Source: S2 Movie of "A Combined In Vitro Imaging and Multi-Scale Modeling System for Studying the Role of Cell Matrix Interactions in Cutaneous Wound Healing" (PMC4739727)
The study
The authors place clusters (explants) of TERT-immortalized human dermal fibroblasts on fibrin gels, image cells and gel over a day, and compare gels whose sides are held (Fixed) or released (Free) with a computer model.

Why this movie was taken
It is the time-lapse of the one Fixed gel, whose sides stay attached to the PDMS mold; the gel bottom is attached to glass. Three explants of about 6,000 cells each were set in a triangle, about 2 mm centre to centre. The gel contains 4 µm microspheres as position markers. Transmitted-light DIC, 10x, 36 fields tiled 6x6, every 15 min for 24 h at 37°C; focus was readjusted periodically. Nothing is fluorescent: the coloured arrows are overlaid by software and give direction and size of cumulative displacement of tracked microspheres since the start (colour bar 0-200, presumably µm). Red circles in the first frame are not explained, probably the tracked microspheres. No clock or scale bar is printed.

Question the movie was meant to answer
How do the explants and the surrounding gel change over 24 h when the gel sides are held, and how does any microsphere displacement vary with place and time?

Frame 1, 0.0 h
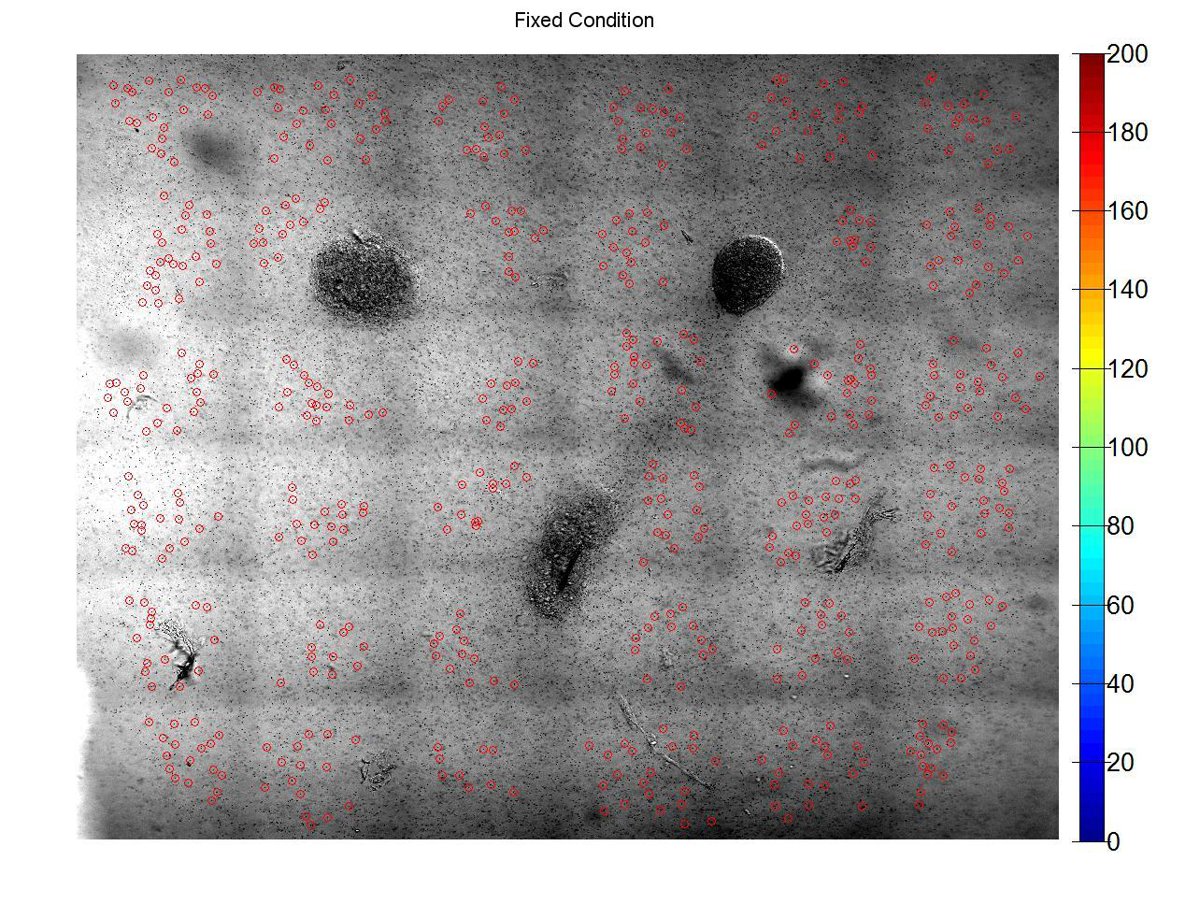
Three clusters of human dermal fibroblasts sit on a fibrin gel, a simplified version of the provisional matrix that fills a fresh skin wound. In other work, fibroblasts grip fibrin through integrins, spread, and pull with actomyosin. Their traction draws fibres inward and can align them into stiffer tracts between neighbouring clusters, which then guide migrating cells. Here the gel is anchored to glass below and to the mold at its sides, so any pull should meet resistance and build tension rather than freely shrink the gel. The embedded microspheres will report how far that pull carries the matrix.

At this moment the system is at its reference state: the tracked beads, probably those circled, carry no displacement arrows, which says nothing about tension already present. The fibroblasts are still massed in dense clusters, with no clear radial fringe of spread cells and no obvious matrix tract joining them. The clusters are not equivalent, though. One is compact and sharply bounded, another is broader with a granular edge, and the third is elongated, with a diffuse speckled trail toward the compact one. That trail is probably cells or material scattered during placement, since directed migration cannot be judged from one frame.

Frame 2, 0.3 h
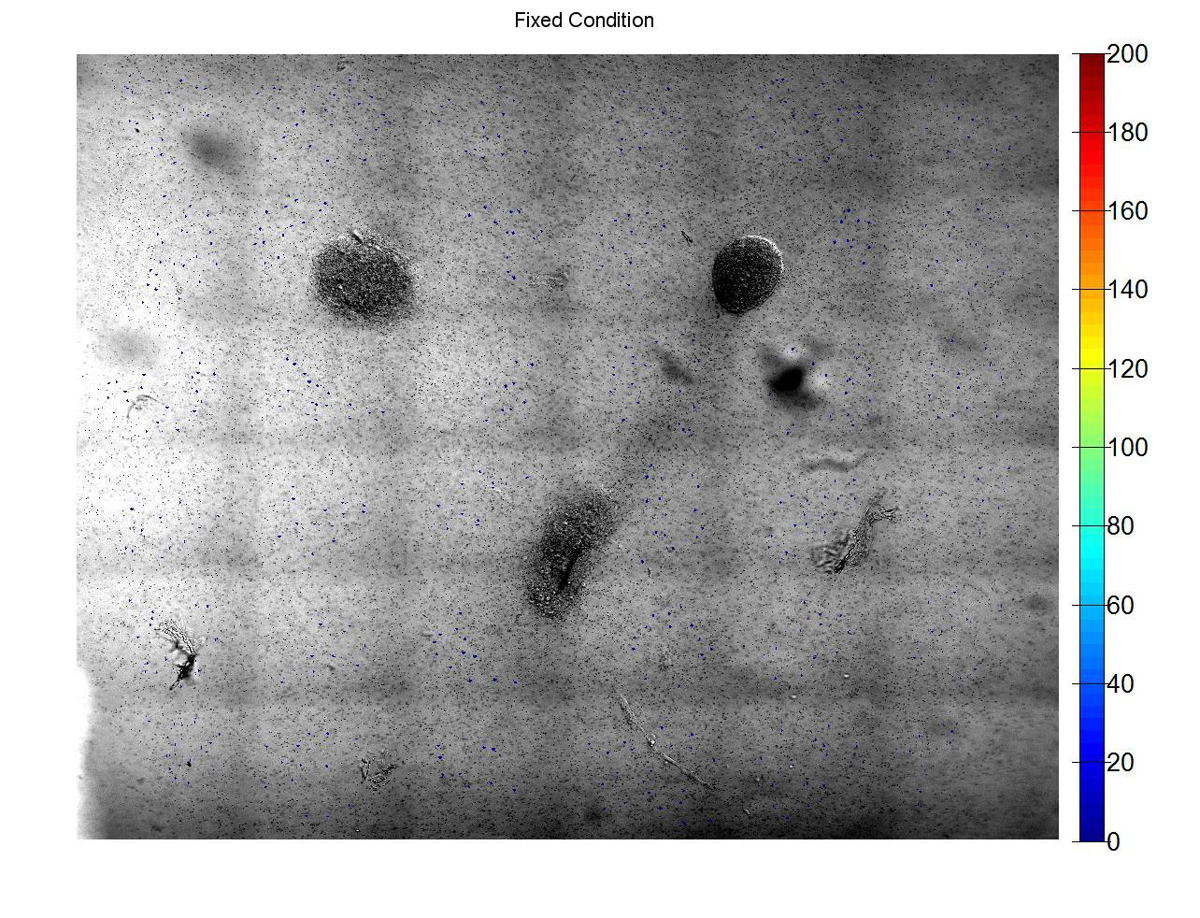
The fibroblasts are already drawing the fibrin inward in this first 15 minutes. Beads on the outer flanks of all three clusters shift by about 4-5 on the scale, each toward the triangle, while the far corner and the gel's free margin shift by only about 1. Movements that point in opposite directions on opposite sides cannot be stage drift. The overlaid markers, which now sit where the circles were, are still too small to show this; the fine bead pattern of the gel does.

Contraction without a lag suggests that the explants had attached and begun to pull while the gel was being prepared, so the first frame is probably a convenient zero rather than an unstressed gel. In other work, fibroblasts that start out rounded in collagen take about six hours to spread fully, yet they move the matrix most in the first two hours (PMC2764386). The clusters here keep their outlines and show no new fringe of spread cells, and adhesions cannot be seen.

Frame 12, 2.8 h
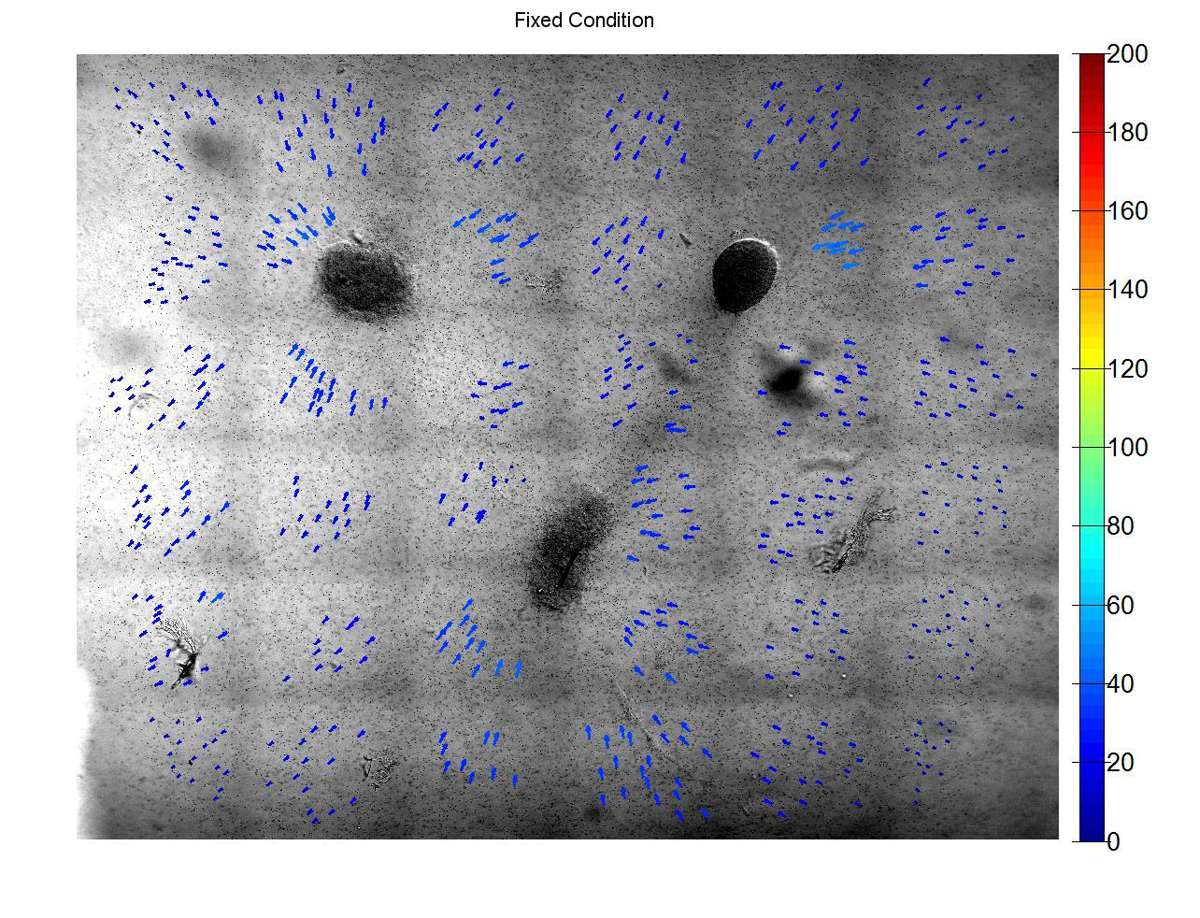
The fibroblasts keep hauling the fibrin inward without a break, and beads beside the clusters reach roughly 40-50 on the scale. The pace is already easing: outside the compact cluster the matrix moves at about 18 per hour in the first half hour but nearer 10 per hour by the end of this interval. Beads around the outer sides of the triangle converge inward, which a uniform stage drift could not produce, while the far corner beyond the elongated cluster moves by less than 10. The anchored gel therefore deforms mostly near the cells, with displacement generally fading with distance.

The pull is not simply radial around each cluster. Between the compact and broad clusters, beads move toward the broad one, even close to the compact cluster, so the clusters' pulls probably overlap unequally.

The clusters themselves tighten: the compact one loses nearly a tenth of its projected area and the elongated one about a twentieth of its length, consistent with actomyosin tension through cell-cell and integrin-fibrin contacts, though neither is visible here. No clear migrating fringe or new matrix tract has appeared, so measurable traction precedes obvious outgrowth at this magnification.

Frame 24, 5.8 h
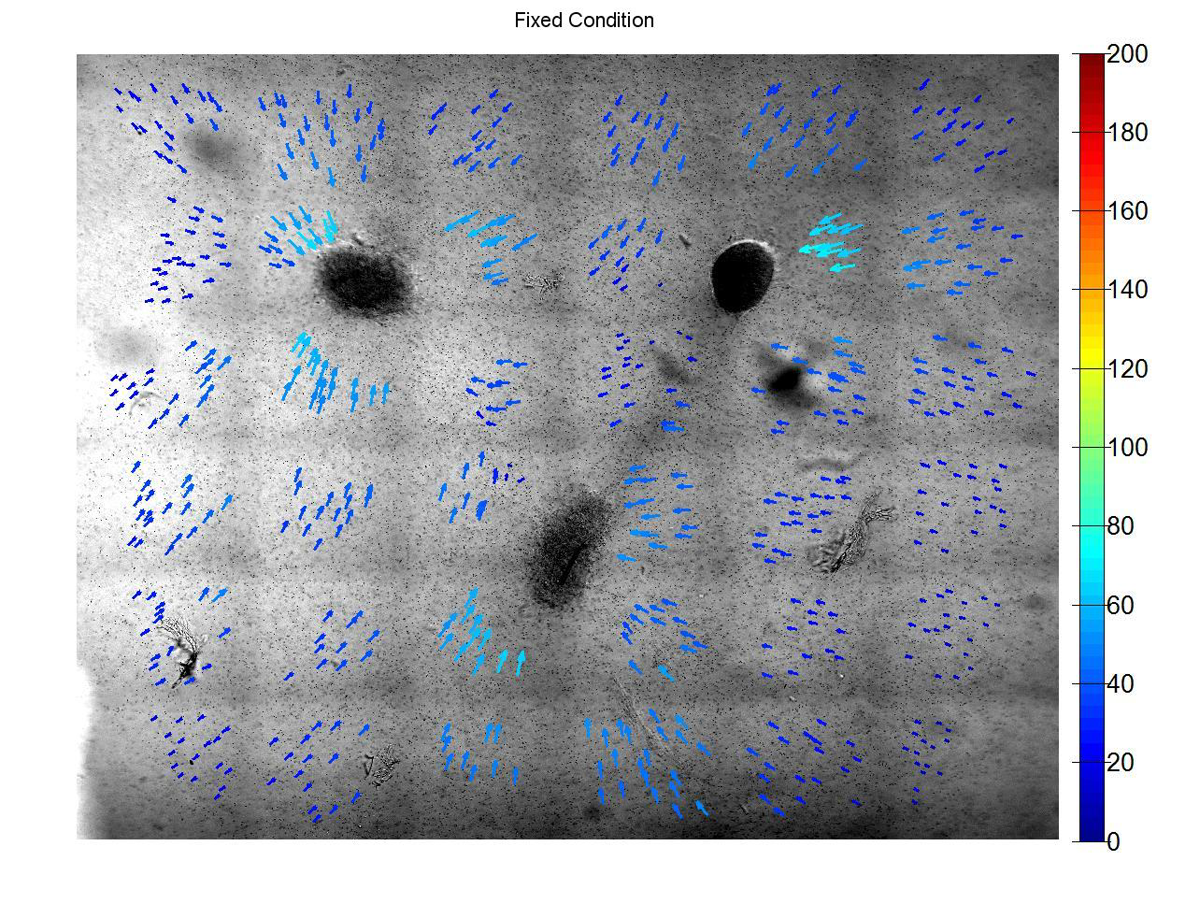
The fibroblasts keep reeling in the fibrin, but more slowly. Beads flanking the clusters now reach about 60-75, a gain of roughly 20-25 in three hours, against 40-50 over the first 2.8 h. The slowing fits an anchored gel in which matrix tension increasingly balances cell pull. In other work, fibrin stiffens as it is strained (PMC2711623), and fibroblasts in collagen move the matrix less after the first hours while their force is still held (PMC2764386), so slower displacement need not mean weaker contraction.

The strongest movement remains on the outer sides of the triangle, especially outside the compact cluster. The least-moved fibrin inside the triangle lies against the compact cluster's inner side, at about 15-25, with a few lagging beads beside the elongated cluster too. Opposing pulls probably cancel there, so tension could still be high. Most beads between the broad and elongated clusters have moved about 40-50. Beyond the triangle, displacement falls with distance, and the far corner lags.

The clusters change little in size, so ongoing traction does not depend on visible compaction. Short fine lines now edge the broad cluster on its side facing the compact one, perhaps early protrusions or fibres. No definite outgrowth or new matrix tract is visible.

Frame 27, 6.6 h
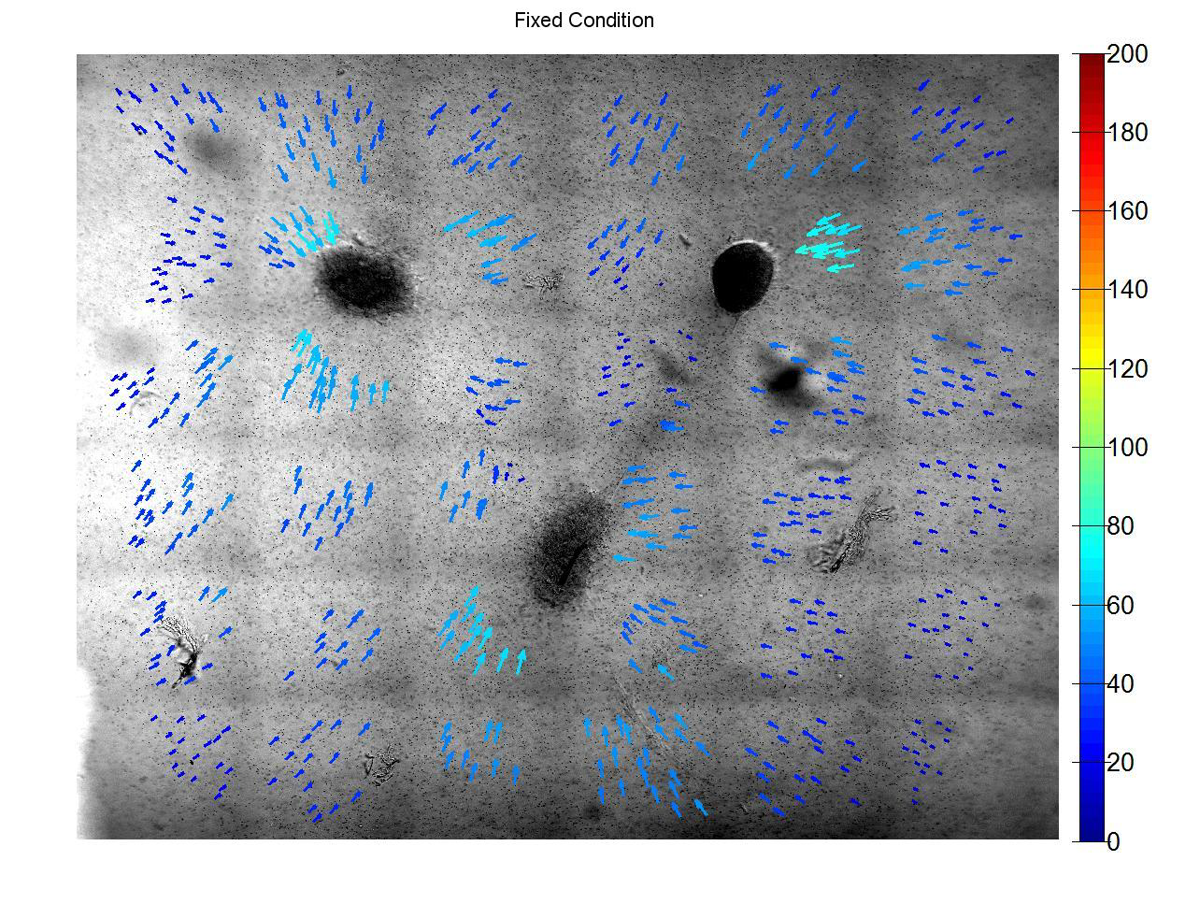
The fibroblasts keep up a slow, steady pull on the fibrin, with no new phase of behaviour in these 45 minutes. Beads outside the compact cluster and flanking the other two gain only about 3-5 on the scale, reaching roughly 65-75. That rate is similar to or a little below that of the previous three hours. Bead directions hold, and the least-moved fibrin still lies along the compact cluster's inner side. The gel does not visibly recoil, so the cells are at least maintaining their grip as matrix resistance probably builds.

The compact cluster shows a hair-like strand at its tip facing the elongated cluster, and a few finer lines along the outer flank where the beads move most. The strand is not new: it can be traced faintly at 2.8 h and was clear by 5.8 h, so it has strengthened slowly. It could be a thin cell protrusion or fibrin drawn taut by the pull. Neither migrating cells nor a continuous tract between clusters can be identified.

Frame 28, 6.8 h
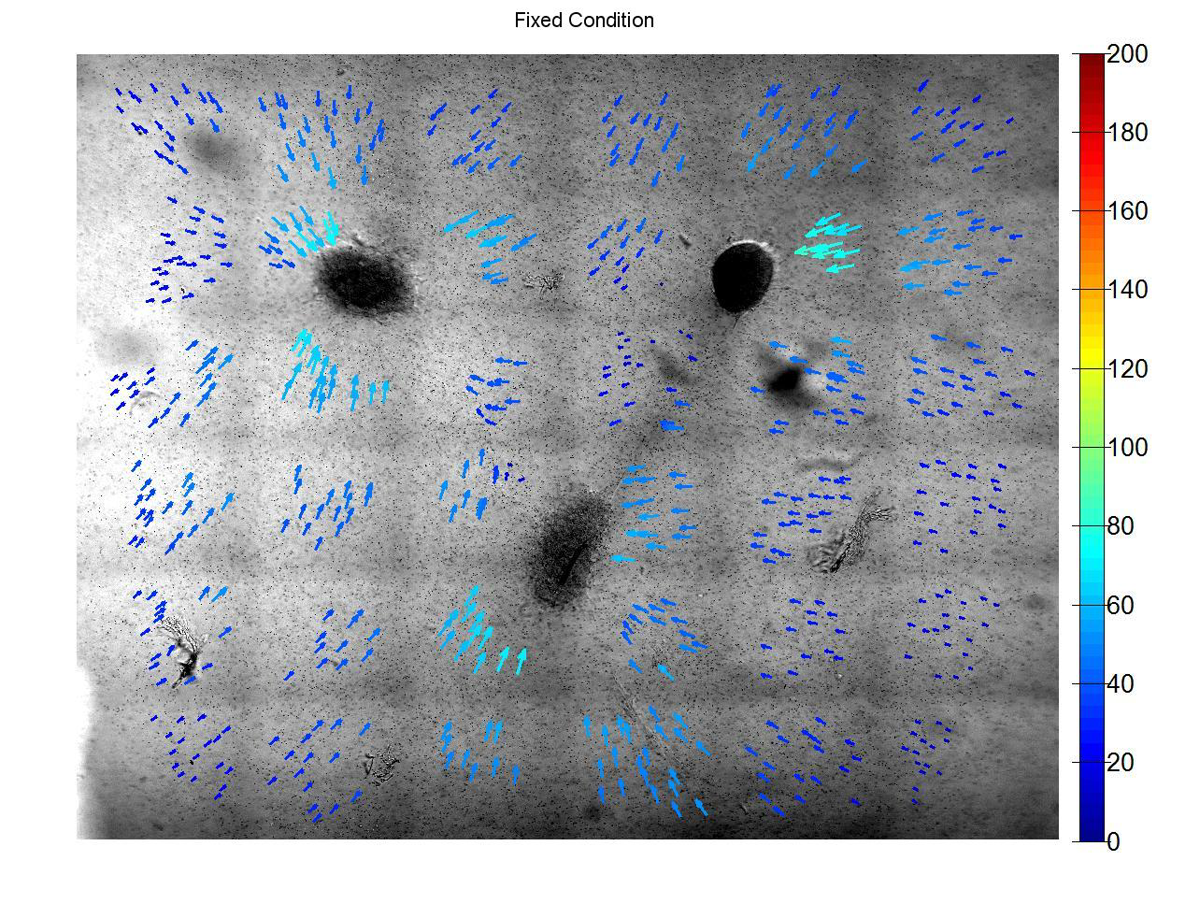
The fibroblasts continue their slow pull on the fibrin, and nothing clearly new happens in these 15 minutes. Bead displacements rise by no more than a unit or two on the scale, close to what tracking can resolve in so short a time, and they keep their directions. That is what the pace of about 5 per hour over the past hour would give, so it does not show that pull and matrix resistance have come into balance. The beads outside the compact cluster remain the most displaced. With no recoil, the cells are still gripping the gel, although displacement alone cannot show whether force is rising.

The hair-like strand on the compact cluster's side facing the elongated one persists in the same place. It has not clearly lengthened, so it could still be either a cell protrusion or a taut fibrin bundle. The clusters otherwise keep their size and outline, with no definite outgrowth.

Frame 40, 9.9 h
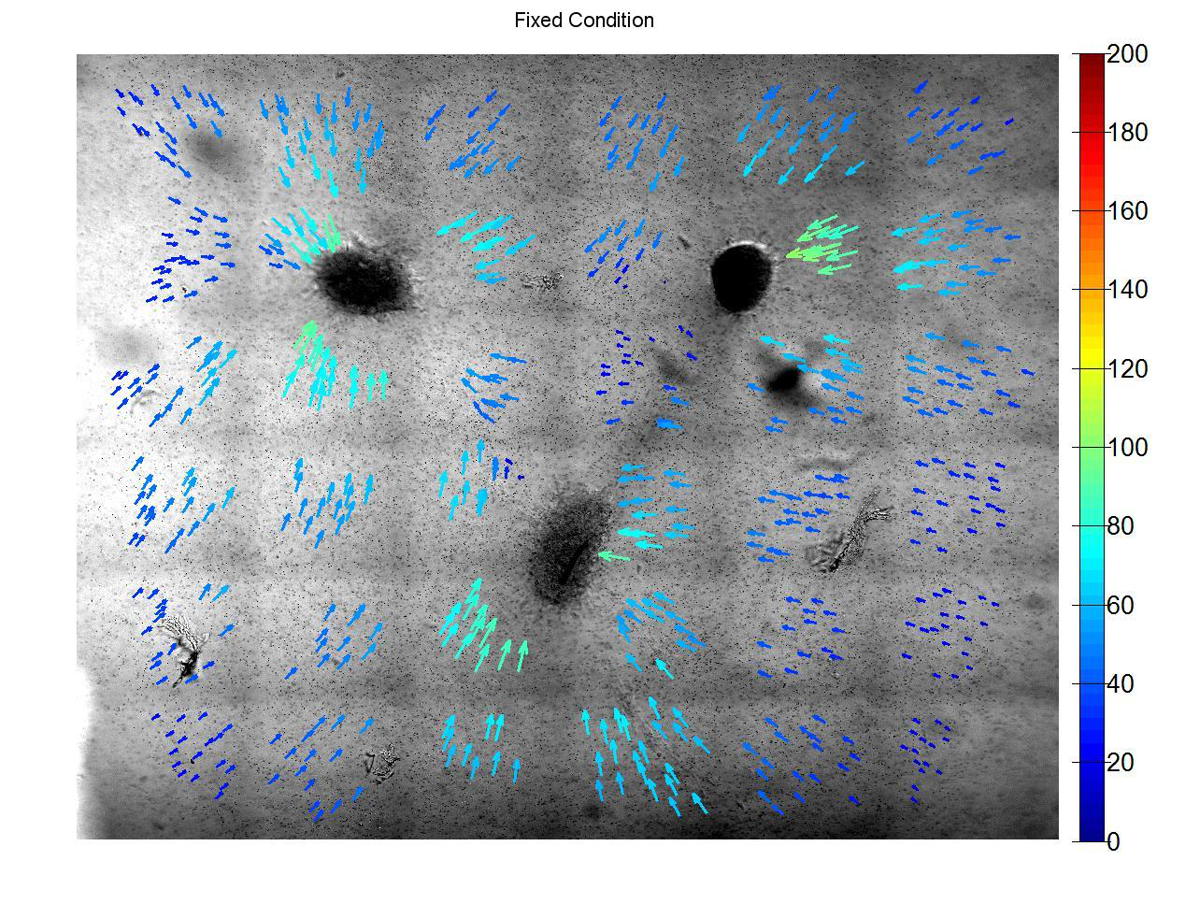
The fibroblasts go on reeling in the fibrin without reaching a plateau, but the matrix yields less than before. Displacement climbs gradually, with no sudden jump: beads outside the compact cluster rise from about 75-80 to roughly 90-95, and the nearest beads beside the other two reach about 80-90. The gain of about 13-17 in three hours compares with 16-25 between 2.8 and 5.8 h. A stiffening, anchored network or weaker pull would both give this steady easing.

The far corner still barely moves, so the displacement gradient steepens toward the clusters. The fibrin on the compact cluster's inner side also gains only a few units.

The broad cluster's outline becomes angular. A straight edge with a sharp corner forms on its side facing the elongated cluster, and radial spikes fan out from its ends; the elongated cluster has a faint fringe. These are probably protrusions or fibrin bundles under tension. Meanwhile beads around the outer flanks of the broad and compact clusters blur while those in mid-triangle stay sharp. The gel there may be shifting vertically under the pull, although uneven focus is also possible. No continuous new tract joins the clusters.

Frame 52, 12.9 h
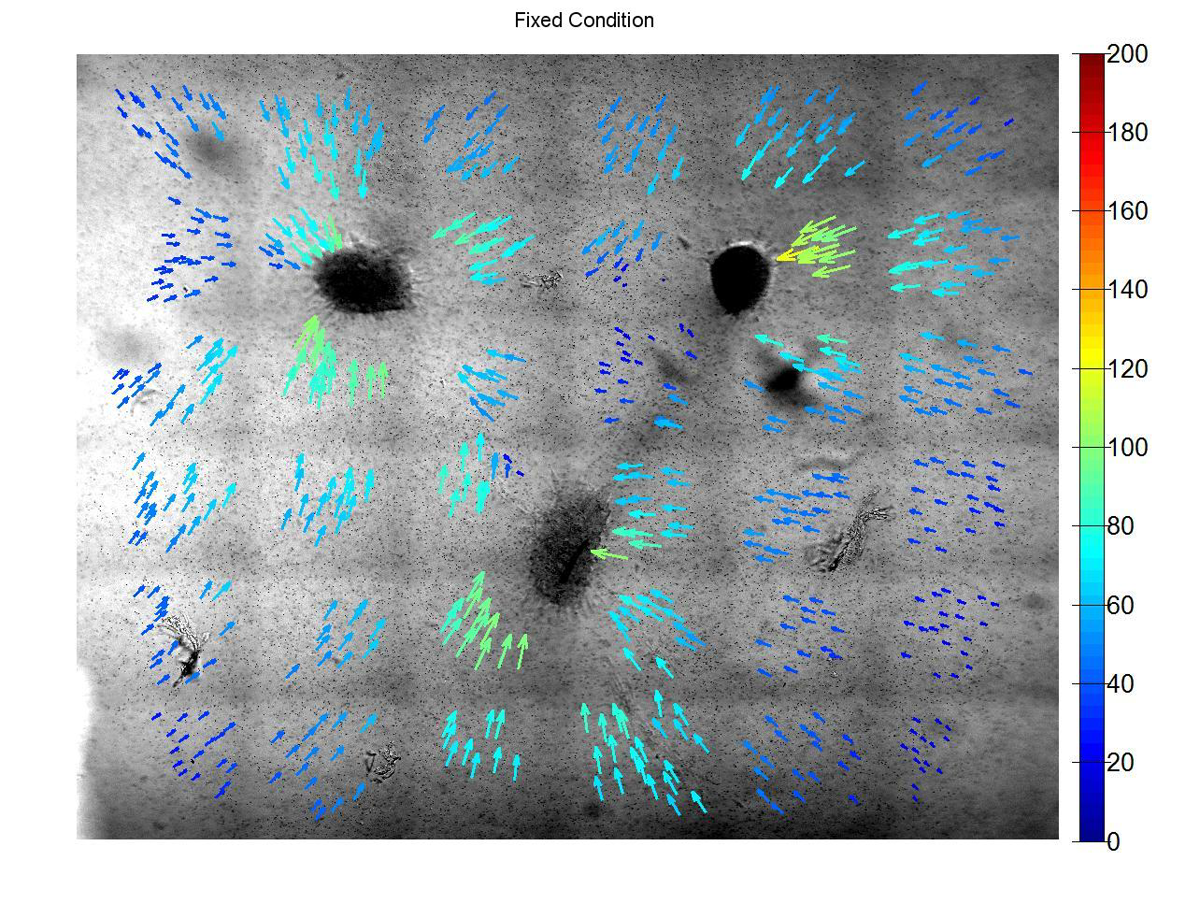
The fibroblasts keep drawing the fibrin inward at a slightly lower pace than in the previous three hours. The most displaced beads outside the compact cluster rise smoothly to about 105-120, and those nearest the other two reach about 85-105, with gains of roughly 10-16 over most of the surrounding gel. The anchored network is probably resisting more as it stretches and densifies, although weaker pulling would look similar. Bead directions barely change and nothing recoils, so the matrix is held without visible slippage.

The far corner stays near 10-20, so strain still concentrates around the clusters. Fibrin between the compact and elongated clusters has moved far less than the outer gel, about 20 beside the compact cluster and 40 midway, as expected where opposing pulls partly cancel, even if that fibrin is taut.

Radial spikes are now clearest around the broad cluster, at both ends of its straight edge, with shorter ones on the compact cluster and a fringe on the elongated one. They suggest protrusions or aligned fibres, although beads around the clusters are increasingly out of focus. The dark band between the compact and elongated clusters was present earlier, so it is not evidence of a new tract, and no cells are clearly migrating along it.

